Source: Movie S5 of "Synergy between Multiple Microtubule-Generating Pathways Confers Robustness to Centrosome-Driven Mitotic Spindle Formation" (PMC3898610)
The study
The authors use the syncytial Drosophila embryo, where many spindles form at once in a shared cytoplasm, to ask which sources supply spindle microtubules. They use mutants, interfering antibodies and a cold treatment that takes spindles apart so that they can be watched rebuilding.

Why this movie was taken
It tests two proteins, the fly homologs of the spindle assembly factors TPX2 and HURP. Left: d-tpx2 mutant embryo (mei-38[1], null). Right: d-hurp mutant embryo (mars[P], hypomorphic). Both express EB1-GFP (greyscale), which marks the growing plus ends of microtubules; DNA is not labelled. Embryos were held at metaphase on ice for 90 min, then filmed at 22°C, with imaging typically starting about 30 s after removal from the cold. Spinning disc confocal, projections of five slices. The clock runs from 00:00 to 06:40 (read as min:s). Each field is 45.26 µm across; no control is shown.

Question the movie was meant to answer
After cold treatment, where does microtubule growth appear in each mutant, and what arrangement do the microtubules take over time?

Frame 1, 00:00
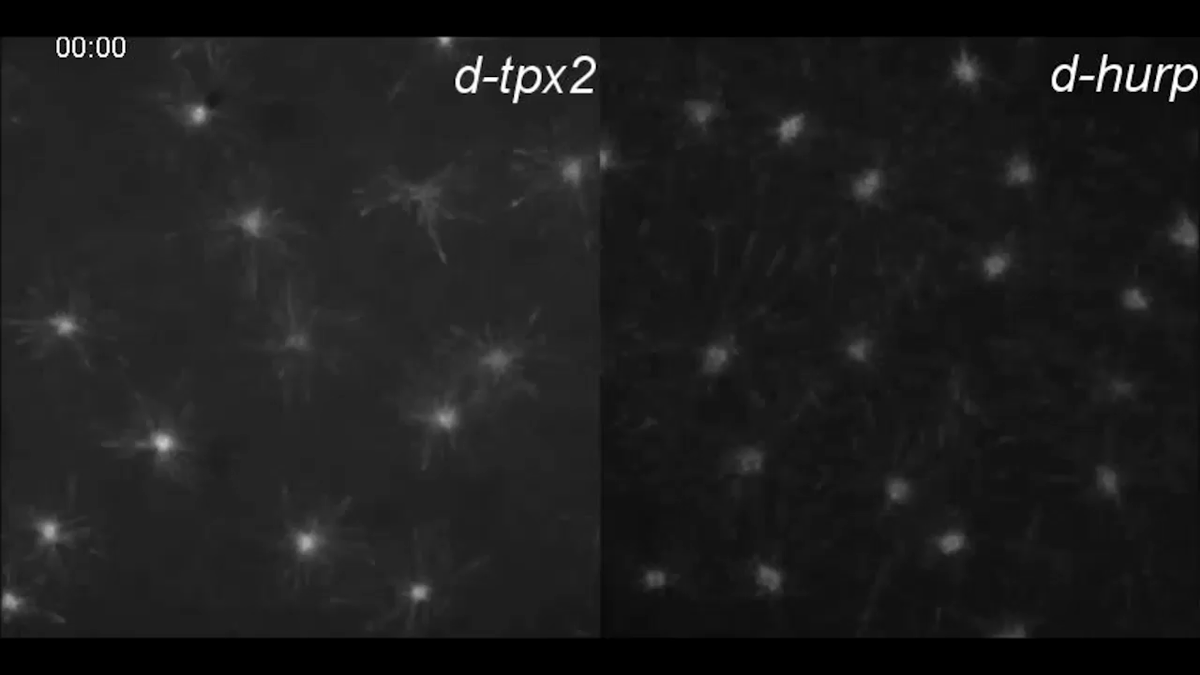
In the syncytial embryo many nuclei divide at once in a shared cytoplasm, each with a spindle between two centrosomes. From other work, centrosomes nucleate microtubules through γ-tubulin complexes, chromatin promotes assembly nearby through Ran-GTP, and augmin seeds new microtubules on existing ones. TPX2 and HURP are Ran-regulated assembly factors in other systems. Cold takes the metaphase spindles apart while the chromosomes stay condensed, so rewarming asks which of these sources can restart when either fly homolog is lost or reduced.

Regrowth has already begun, as expected about half a minute after leaving the ice, and no bipolar spindle is recognisable in either embryo. In the d-tpx2 mutant, centrosomes are the clear sites of growth: EB1 concentrates at each focus and long rays extend in many directions, so these centrosomes do not need d-TPX2 to nucleate. In the d-hurp mutant, EB1 sits mostly in compact foci, probably centrosomes, with short projections; faint streaks lie between some of them. Those could be microtubules growing near chromosomes or distal ends of astral ones; without a DNA label I can't tell. The difference in aster size may reflect genotype, but slightly different time since rewarming could also produce it.

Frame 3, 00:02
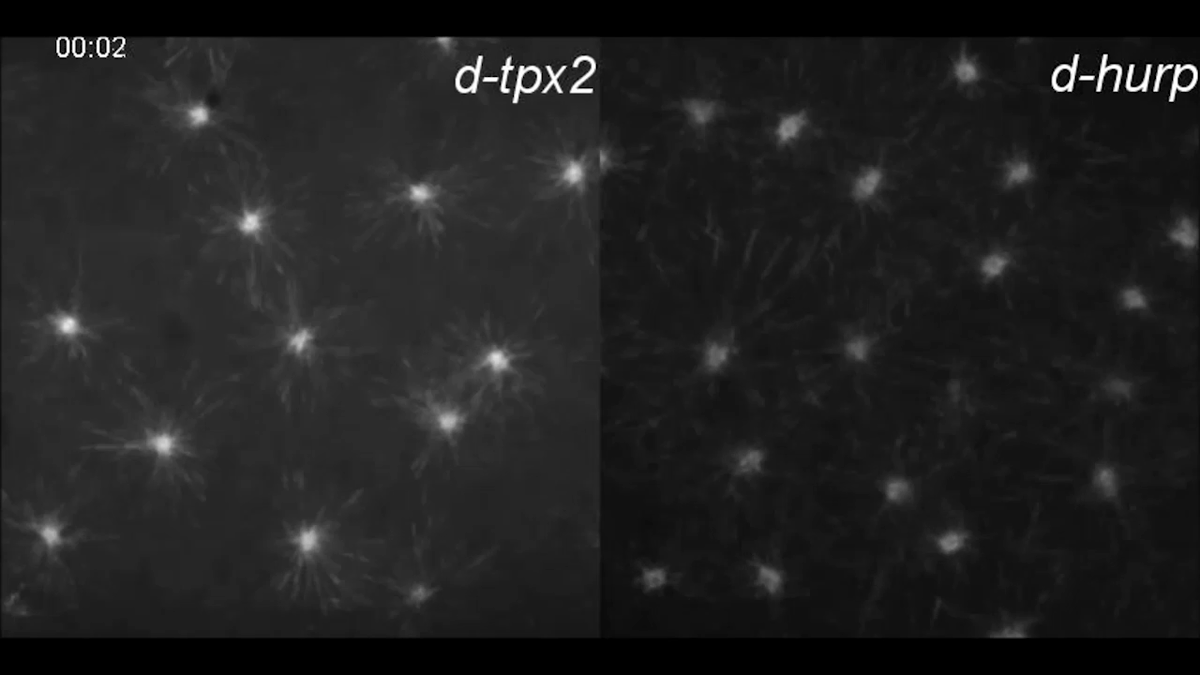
In both mutants microtubules are still growing mainly from the centrosomes, and neither embryo shows a bipolar spindle. In the d-tpx2 embryo most asters now show a tight EB1 focus with many fine rays. EB1-tipped ends typically advance only a few tenths of a micrometre per second, and the two embryos, filmed separately, brighten together, so most of this two-second change reflects a poorly rendered first frame rather than new nucleation. Two asters near the lower edge dim instead, probably by leaving focus. The fullness of the asters supports centrosomal nucleation without d-TPX2, while no separate cluster of growth stands out between them.

The d-hurp centrosomes barely change in shape, but about a dozen faint streaks between them are clearer. Most of those in the left half of the field point back toward one centrosome, which favours distal ends of long astral microtubules there, though assembly near unlabelled chromosomes remains possible elsewhere.

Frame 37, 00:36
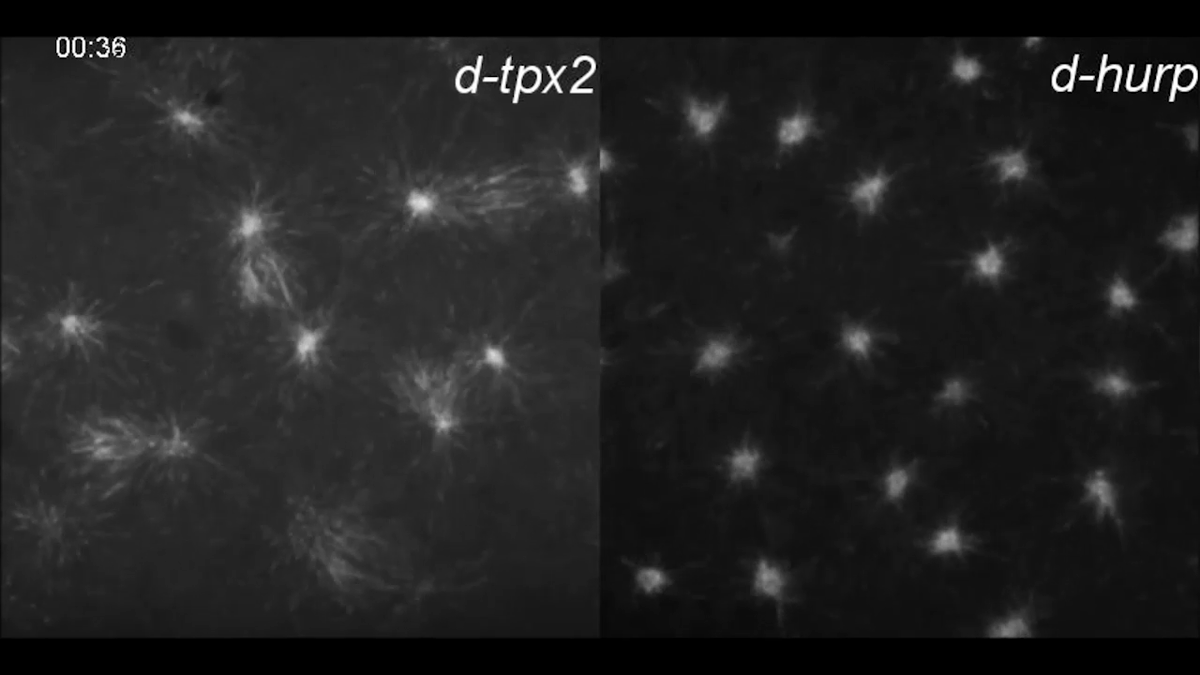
In the d-tpx2 embryo, growth is shifting from all-round asters to the space between paired centrosomes, the first step toward bipolar spindles. In the upper central pair, EB1 builds a patch about 4 µm from the nearer centrosome, close to midway, from about 00:08. The upper right pair, about 12 µm apart, is now joined by a spindle-like array, and other centrosomes carry one-sided fans while their remaining rays shorten. In an apparent control embryo rewarmed in the study's companion movie, clusters arise mid-gap, where a matching DNA-labelled embryo has its chromosomes, on nearly the same schedule. Chromosome-driven growth, or branching where astral microtubules meet chromosomes, therefore probably starts on time without d-TPX2. The lower asters blur, probably partly through focus drift.

The d-hurp centrosomes gain only short rays, and no array joins them or gathers between them, unlike in that control. The earlier streaks fade within about 10 s, as expected if they were shrinking astral ends; a changing focal plane, which brings another centrosome into view, may contribute. Whether the missing growth is delayed or blocked is not yet clear.

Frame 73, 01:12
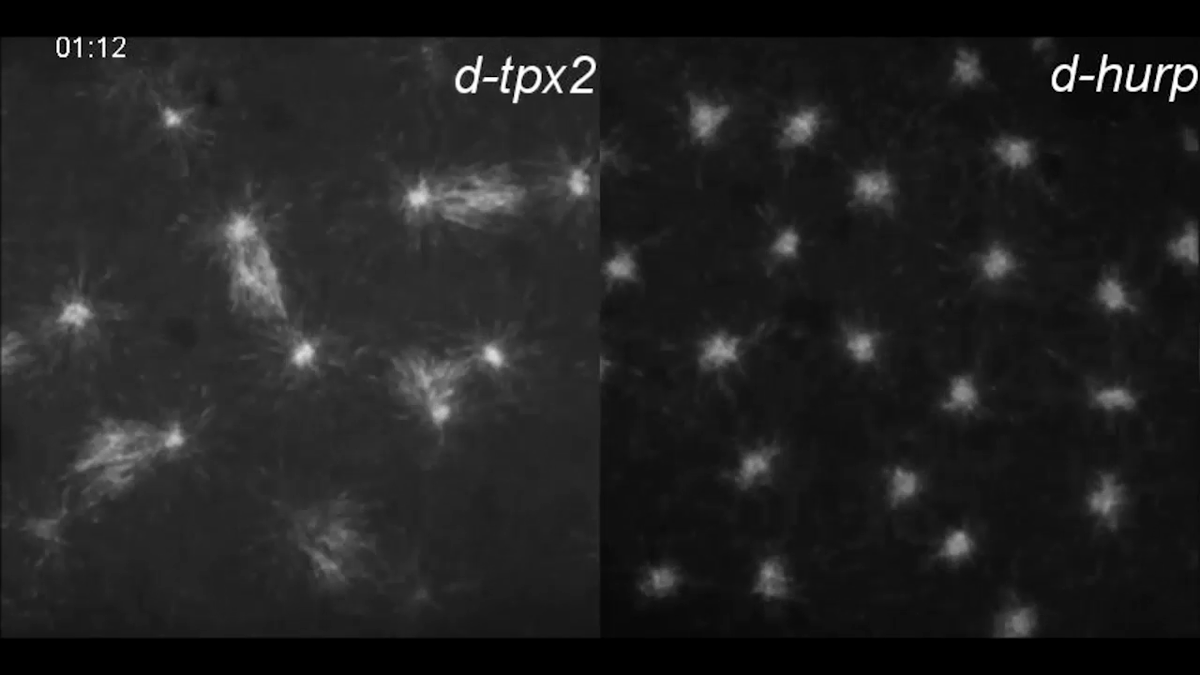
In the d-tpx2 embryo, the loose fans are consolidating into dense spindle bodies while astral rays shorten, so microtubule growth and bundling near the presumed chromosomes proceed without d-TPX2. The growth is not simply strongest at the foci: EB1 in the left-hand fan first thickens 4–5 µm out from its centrosome, and in the upper right pair it peaks nearly midway, so local nucleation or augmin-dependent branching probably feeds these bodies. They are becoming lopsided, though. In the upper central and upper right pairs, the body now merges broadly with one centrosome and ends bluntly about 4–5 µm short of the other. A thin edge bundle still reaches the lower centrosome of the central pair at about 01:00, then becomes hard to follow. Apparent control spindles also stop short of centrosomes at this stage, but stay centred between them, so the off-centre position is the unusual feature rather than the gap. EB1 marks only growing ends, so non-growing microtubules could still span the gaps.

The d-hurp centrosomes keep nucleating short rays, but no body forms, so a few seconds' difference in warming is now a weak explanation. Their closer packing may mean a later nuclear cycle, which complicates comparison.

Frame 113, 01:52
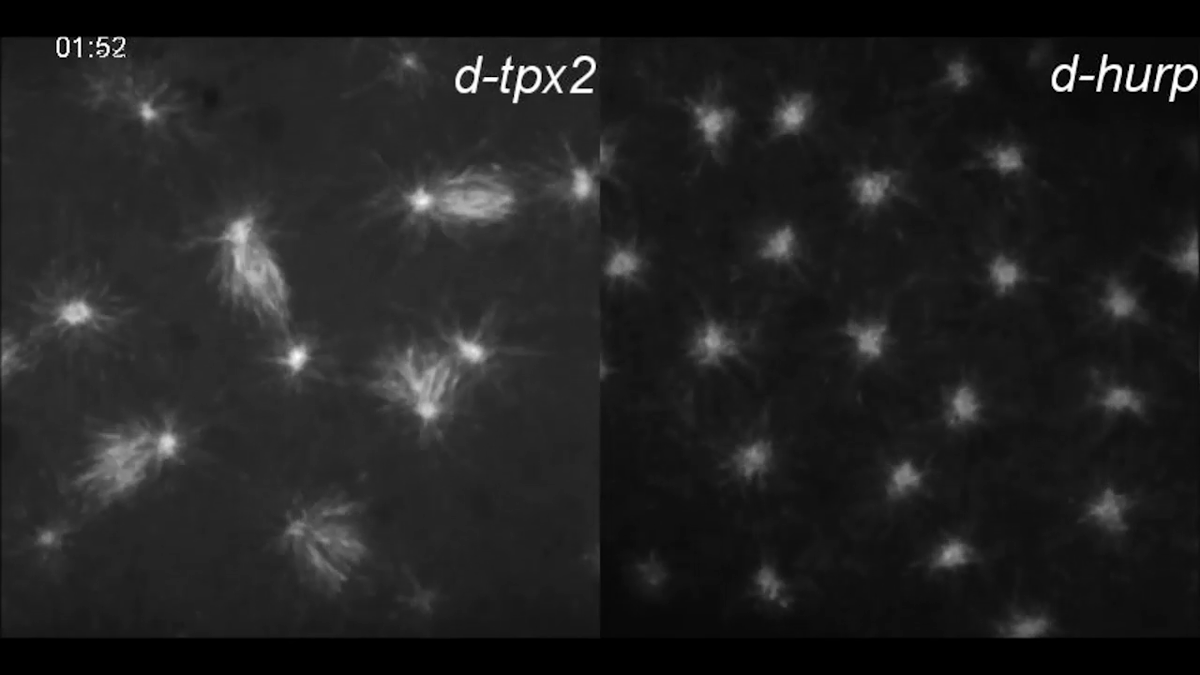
In the d-tpx2 embryo, the spindle bodies are packed into tighter, more parallel arrays and begin to shift toward one centrosome each. Centrosome spacing in the upper right pair stays near 12 µm while the body's free end rounds up and draws back, widening the gap from about 4.7 to 5.5 µm; in the upper right and lower left bodies, the densest growth also moves about half a micrometre closer to the attached centrosome. Minus-end-directed motors and crosslinkers may therefore be gathering the body into one pole with too little pull from the other, although added growth beside the attached centrosome would also shift the signal. The far centrosomes are still contacted weakly: a thin edge bundle reaches the lower centrosome of the upper central pair again by about 01:18, and the faint rays from the lower left body to its far centrosome thin out by 01:52. The lowest body now fans from a recognisable focus, either a pole forming or a centrosome entering the focal slices.

The d-hurp centrosomes keep turning over short rays, and still no body forms, which increasingly suggests that growth beyond the asters is impaired or strongly delayed.

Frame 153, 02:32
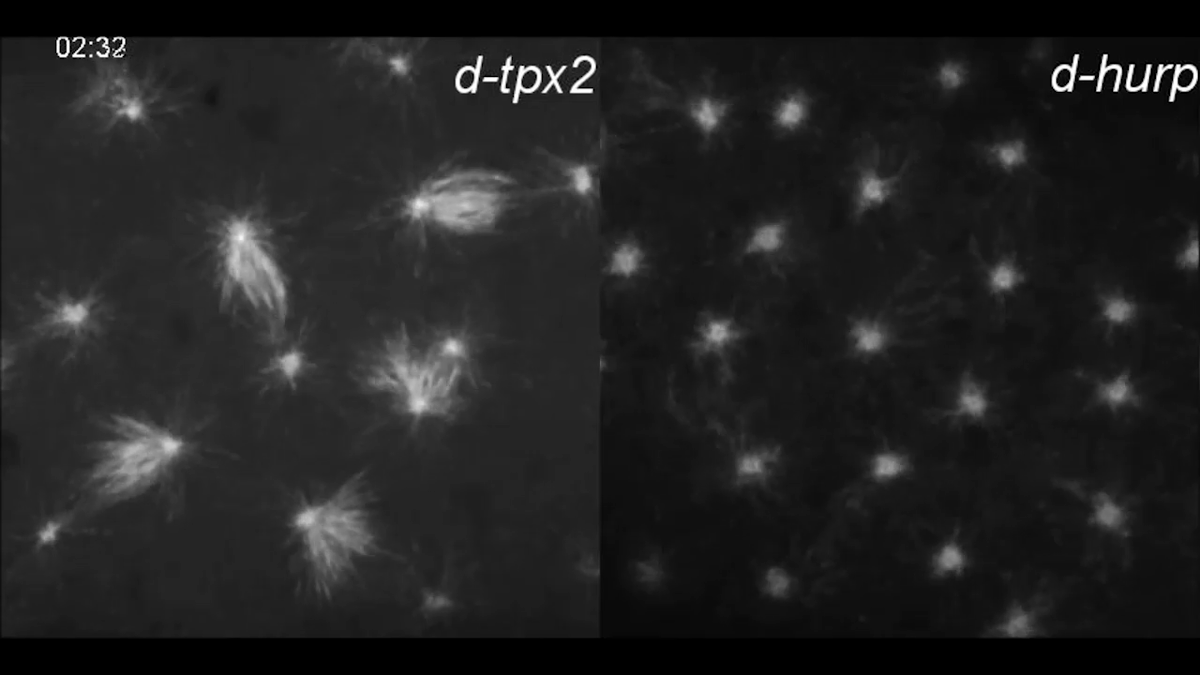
In the d-hurp embryo, microtubule growth is now beginning away from the compact asters. From about 02:18, faint, wavy EB1 threads appear between asters, and by 02:32 they are present in several places, some several micrometres from the nearest focus. This favours delay over complete block, more than two minutes behind the growth in the d-tpx2 embryo. It may be starting near the unlabelled chromosomes, although lengthening astral microtubules remain possible. Residual HURP in this hypomorph could support it. The threads are too sparse to form a spindle body.

In the d-tpx2 embryo, the dense bodies continue to settle onto one centrosome. Spacing between centrosomes is nearly unchanged, yet the peak of growth moves from about 4 to 3 µm from the attached centrosome in the upper right pair and from about 3.7 to 2.3 µm in the lower left one, and the upper right gap widens to nearly 7 µm. Lopsidedness is therefore increasing, not just persisting. Thin rays again link the lower left body to its far centrosome, while the upper central link weakens after about 02:12. Far centrosomes seem to make contacts that fail to mature, perhaps through poor bundling or capture. The lowest body remains a sharp-poled fan, with no second pole clearly joined.

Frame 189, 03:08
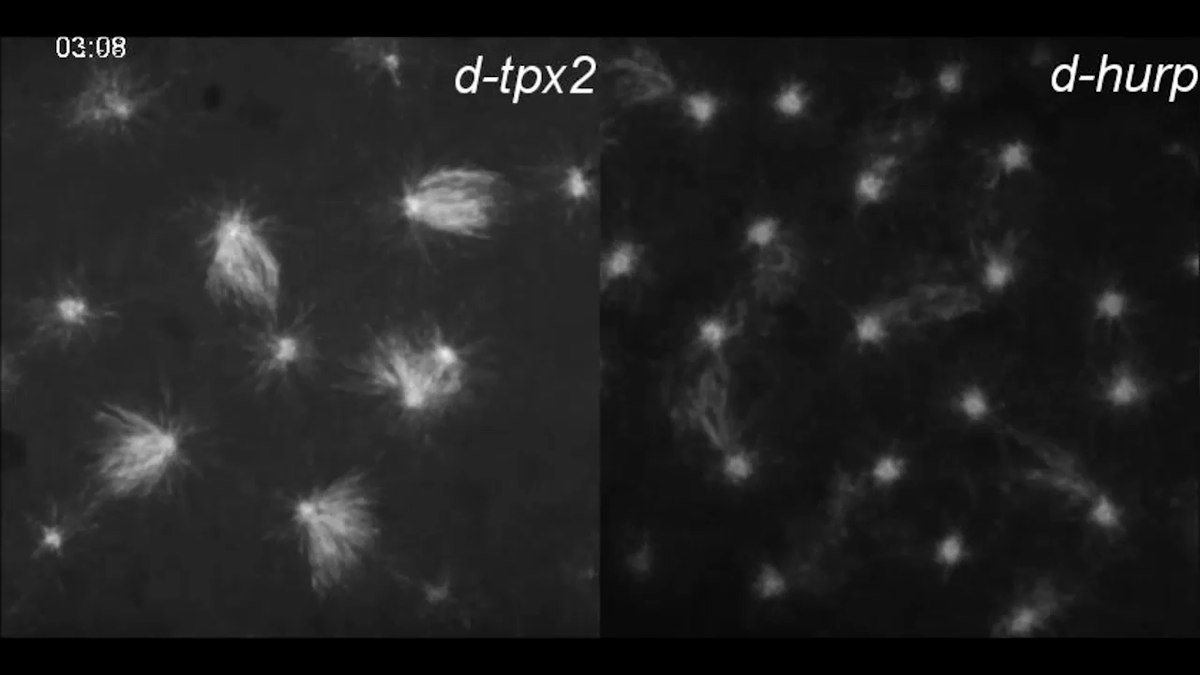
In the d-hurp embryo, microtubules are now assembling into separate arrays between centrosomes about 8–13 µm apart, so reduced HURP delays this growth rather than abolishing it. The arrays do not all start the same way. In the central pair, wavy EB1 threads gather mid-gap first, then reach both centrosomes; in the left pair, mid-gap threads thicken together with those beside the lower centrosome, which they join by about 02:44. Both favour local growth, perhaps chromatin-driven and amplified by augmin, though DNA is unseen. In the lower right, upper and lower arrays, by contrast, signal appears beside one centrosome and spreads across the gap, so captured and branched astral microtubules could start these. Onsets are staggered: the central and left arrays lead and some pairs are only beginning. The arrays stay dim, curved and open, as expected if bundling is weak; fly HURP (Mars) crosslinks and bundles microtubules in vitro (PMC3617137).

In the d-tpx2 embryo, the dense bodies sink further into one pole, with growth now peaking within about 2.5 µm of the attached centrosome, while their free ends splay and links to far centrosomes thin again. The two centrosomes sharing one fan draw together, from about 5 to 4 µm, perhaps because little force holds them apart.

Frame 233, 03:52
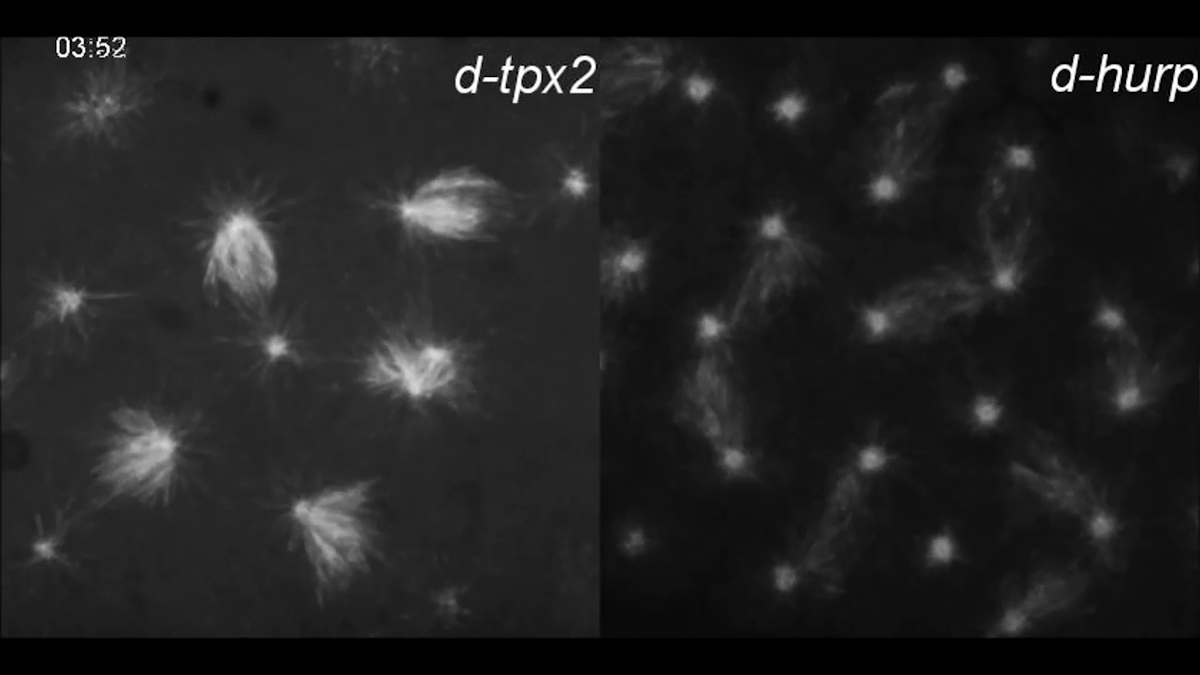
In the d-hurp embryo, arrays that began mid-gap or beside one centrosome are extending to a second one, turning loose threads into faint, roughly bipolar spindles. The left, central and lower pairs are now bridged. The upper left curl joins its lower centrosome by about 03:22, and a new array starts in the right-hand pair from about 03:20. Capture by motors or crosslinkers, together with continued local growth, could produce this. So reduced HURP still allows two-ended attachment, but the arrays stay dim and open, consistent with weak bundling or low microtubule number. The lower right array still stops about 4 µm short of one centrosome. Two centrosomes each contact two arrays, suggesting that neighbouring spindles share poles, unless projection merges separate ones.

The d-tpx2 bodies stay dense and one-sided, their far centrosomes reached by only faint rays at most. In the lower left pair the body rounds up around its own centrosome while the far one begins to drift away, from about 11 to 12 µm, as expected if almost nothing ties them together. The two centrosomes sharing one fan move from about 4 to 3 µm apart, consistent with collapse toward one pole, probably through inward forces that no opposing half-spindle balances.

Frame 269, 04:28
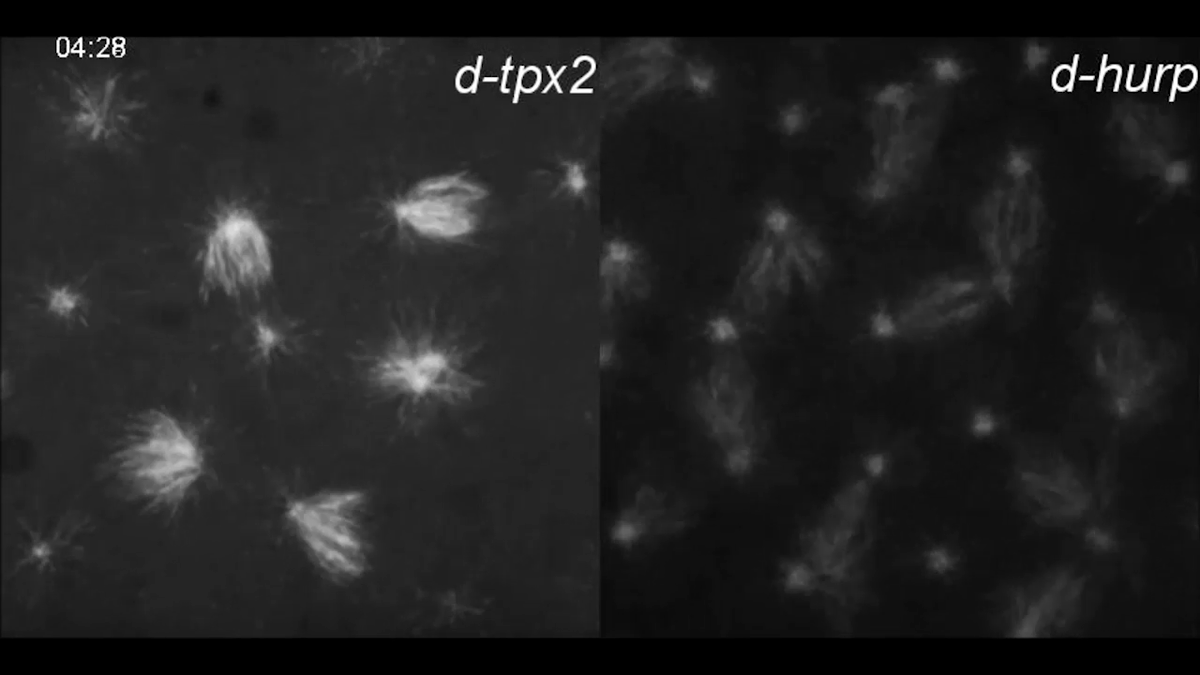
In the d-hurp embryo, threads continue to gather into recognisable spindles, so spindle assembly proceeds, but weakly. The right-hand array fills out while its centrosomes move from about 6 to 7 µm apart, perhaps pushed by overlapping microtubules. The central and neighbouring arrays become broader and more lens-shaped, as more microtubules are nucleated and aligned between poles. EB1 remains faint and loosely spaced inside them, consistent with poor bundling. From about 04:18 a narrow bundle also links a pole of the right-hand spindle to the pole of the lower right array, and a second stray bundle leaves that same pole, so some growth is directed outside the spindles. Centrosomal EB1 declines as growth becomes more prominent between poles; the sharp drop at 04:28 is instead a focus shift, which also reveals arrays at the lower left and upper right.

In the d-tpx2 embryo, the bodies resolve into separate thick bundles with frayed free ends, so strong local bundling still does not produce a second joined pole. Poorly tied centrosomes move differently: the upper central pair closes from about 9.6 to 8.6 µm while the lower left pair separates from about 12 to 13 µm. The two sharing one fan close from about 3 to 2 µm, and growth there becomes more radial, extending the collapse toward a monopolar array.

